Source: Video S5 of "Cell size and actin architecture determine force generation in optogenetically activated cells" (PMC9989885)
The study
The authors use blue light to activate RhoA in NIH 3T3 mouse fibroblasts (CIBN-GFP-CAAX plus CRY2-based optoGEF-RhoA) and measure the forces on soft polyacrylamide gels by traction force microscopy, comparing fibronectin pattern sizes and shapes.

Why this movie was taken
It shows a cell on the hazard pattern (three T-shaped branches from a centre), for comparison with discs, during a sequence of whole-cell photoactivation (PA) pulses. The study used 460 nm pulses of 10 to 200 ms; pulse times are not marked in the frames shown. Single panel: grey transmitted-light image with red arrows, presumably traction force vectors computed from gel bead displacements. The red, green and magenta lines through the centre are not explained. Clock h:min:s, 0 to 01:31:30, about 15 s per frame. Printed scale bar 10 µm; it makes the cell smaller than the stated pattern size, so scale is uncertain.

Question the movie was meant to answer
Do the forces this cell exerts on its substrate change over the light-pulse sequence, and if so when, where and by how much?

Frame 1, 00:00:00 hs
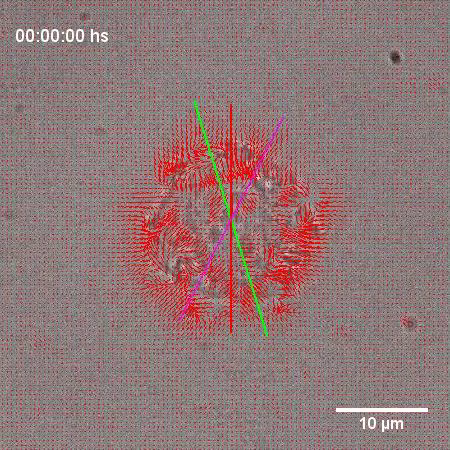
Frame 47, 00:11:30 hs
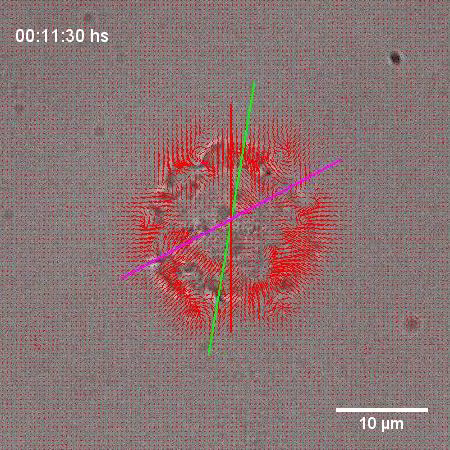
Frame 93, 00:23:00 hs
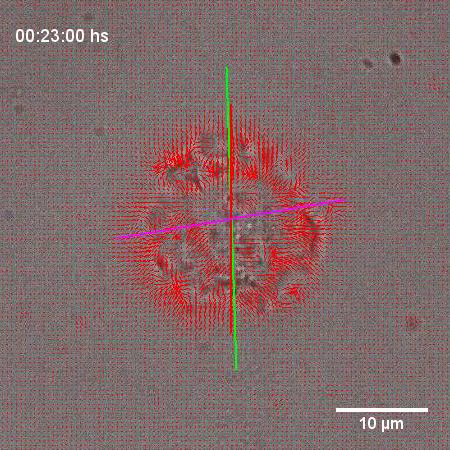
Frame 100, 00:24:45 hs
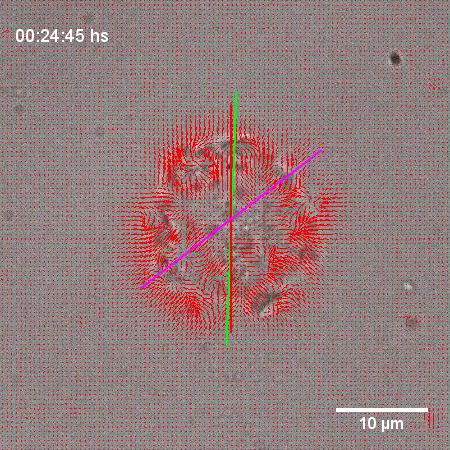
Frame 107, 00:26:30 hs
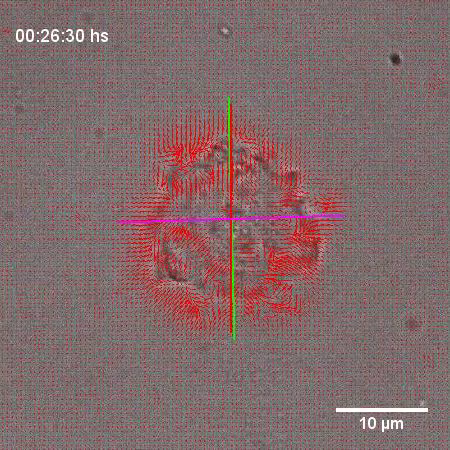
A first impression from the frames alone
The two force lines are skewed with the same handedness for most of the movie, suggesting a persistent net torque or a systematic error in the traction field. Seen: turning clockwise from the longer to the shorter line gives 90° or less, within reading error, in essentially every sampled frame from 1 to 324 (by eye about 45° in frame 1, 50° in 47, only about 10° in 116, 45° in 126, 40° in 158, 55° in 226, 70° in 249 and 314). It slightly exceeds 90° only around frames 325-346, then returns below 90° (about 60° in 367). The notes treat the skew as noise or doubt about the lines, but random noise should give both senses equally. The lines are closest to parallel when their lengths are nearly equal (116, 21) and closest to perpendicular when lengths differ most (189), as eigenvectors of a non-symmetric moment matrix should behave. Established: an isolated adherent cell should exert almost no net torque, so the antisymmetric part should vanish. Inference: either a constant bias (residual image rotation, truncated field, wrong centre, unbalanced force) contaminates the moment, or a chiral actin swirl produces torque-like traction whose counter-torque is lost by the reconstruction. The skew also gives a per-frame error gauge for the modest light responses.

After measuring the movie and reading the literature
Skewed force axes reflect a tiny twist residue
The two force axes drawn on this light-activated cell lean in one sense for most of the film, but the lean probably exaggerates a twist of only about 2% of the cell's pull; it leans the other way in the one disc cell shown, so it is more likely leftover measurement error than the cell twisting its gel, though its origin could not be tested directly.

What could not be tested comes first: the raw displacement fields are unavailable and only one hazard and one disc cell show the lines. The geometry of the lines is measured; the cause of their skew is inferred.

A cell on an elastic gel pulls inward. Its pull can be summarised by a first force moment: overall contraction, a preferred axis, and a twist. An isolated cell should have no net twist, so two principal axes should be perpendicular. The first reader noticed that here they are not, and lean one way.

That is true with a correction. I fitted both lines in every frame. Seventy-eight of 362 usable frames are perpendicular to within a degree. Of the other 284, 266 lean one way; 16 of the 18 exceptions fall in frames 325-349. The perpendicular frames occur mainly when the lengths are similar, where a non-symmetric matrix can have complex axes. If software then uses the symmetric part, both lines should snap open about a fixed bisector. At 43 switches green moved -25.6° and magenta +23.3°, the bisector only -2.5°; ordinary neighbouring frames show no such jump. The lines are therefore probably eigenvectors of an unsymmetrised moment, as the reader guessed. The fit is imperfect: only 46 of 78 perpendicular frames had the small length difference I expected, and length changes at switches match a simulation only roughly.

This shrinks the finding. If length follows eigenvalue, the twist is about 2.3% of the contractile moment. It looks dramatic because this cell pulls almost equally in all directions, so a small twist swings the axes widely. The disc cell, about twice as anisotropic, stays near 94° and leans the opposite way. Two disagreeing cells establish no handedness.

Is any of it cellular? The tilt of the drawn arrows near the cell follows the inferred twist in time, weakly to moderately (0.13-0.40; 9 of 14 ring tests significant). In the disc stress movie the strongest link is in the cell-free area, as background error predicts, but the hazard cell does not show that. The twist rose after five of six pulses in the hazard cell, without a consistent change in the disc. Actin swirls in fibroblasts on islands, but five of six is not significant and the sign later reverses.

The authors used Fourier inversion against one trypsin reference, a plausible source of per-cell bias. None of the four main figures or Fig S1 uses these axes, and nothing here shows the strain-energy conclusions to be affected. In this movie, axis angles should not be read as cell polarity when the two lengths are similar.

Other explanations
1. Chiral actin swirl with torque-like traction. For: persistent sign; residue rises after 5 of 6 pulses in the one hazard cell (e.g. 1.6 to 5.0, 0.7 to 3.6 px; 5.0 to 3.6 at the second); fibroblast actin swirls on islands (PMC6432717); one viewed frame of a hazard actin movie looks pinwheel-like, unquantified. Against: the one disc cell has opposite sign and a mixed pulse response (larger negative at 3 of 6) though its contraction rises more; 5 of 6 is not significant (two-sided sign test 0.22); correlation with total contraction is weak (0.17); sign reverses at 325-349; net torque is mechanically forbidden for an isolated cell (established). No actin was imaged in this cell, so it is not excluded. Probability 0.1.
2. Symmetric random noise. Against: 266 of 284 one-sided over many correlation times. Probability 0.03.
3. Lines are not moment eigenvectors (e.g. independently chosen axes). Against: 90° mass and symmetric jump. For: 46 of 78 shortfall above; the paper does not define the lines. Probability 0.1 (concerns the lines, so it overlaps the rest).
4. Drift or image rotation: in-movie translation about 0.2 px or less; rotation and bead registration untested. One possible cause inside the best explanation.
5. Wrong origin plus unbalanced force: also inside it; not separable without raw fields.

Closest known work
Nearest: PMC6396918 (opened, passages), keratocyte traction: diagonalises the 2x2 dipole matrix and plots large and small principal dipoles. Same: dipole eigenvectors as axes. Differs: no persistent non-perpendicular skew or exact-90° fallback in those passages. What is left as new is only a caution about reading the axes in this movie.
PMC6432717 (opened, passages): fibroblast actin on round islands tilts counter-clockwise in a chiral phase. Same: fibroblasts, islands, handedness. Differs: actin, not a traction torque.
PMC10511242 (opened): optogenetic doublets; passages only showed its citation of Mandal et al. 2014 on cell dipoles, not found in my search and not read.
PMC6345967 (opened): traction regularisation; no torque passage found; cites Butler 2002 on traction moments, not read.

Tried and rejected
Absolute tangential tilt from arrow texture: recovers synthetic swirls of 1.3°, but real hazard rings gave means of opposite sign (-0.079, -0.010, +0.044), and the line-free stress movie gave values negative in the sampled episodes while the residue is positive, so absolute torque cannot be read; only frame-to-frame covariation was used.
Line masking as the cause of that covariation: checked on line-free stress movies; it survives at p<0.05 in 4 of 8 near rings.
Image rotation from three specks: only one matched reliably.
Reversal at 325-349 as an event in arrow tilt: shifts in the expected direction in all four near rings, but about one frame sd; suggestive only.
Line lengths as symmetric rather than full eigenvalues: simulated; fits the switch data worse (length change -2.8 px predicted, 0.0 seen, against -1.1 for full eigenvalues). Neither is exact.

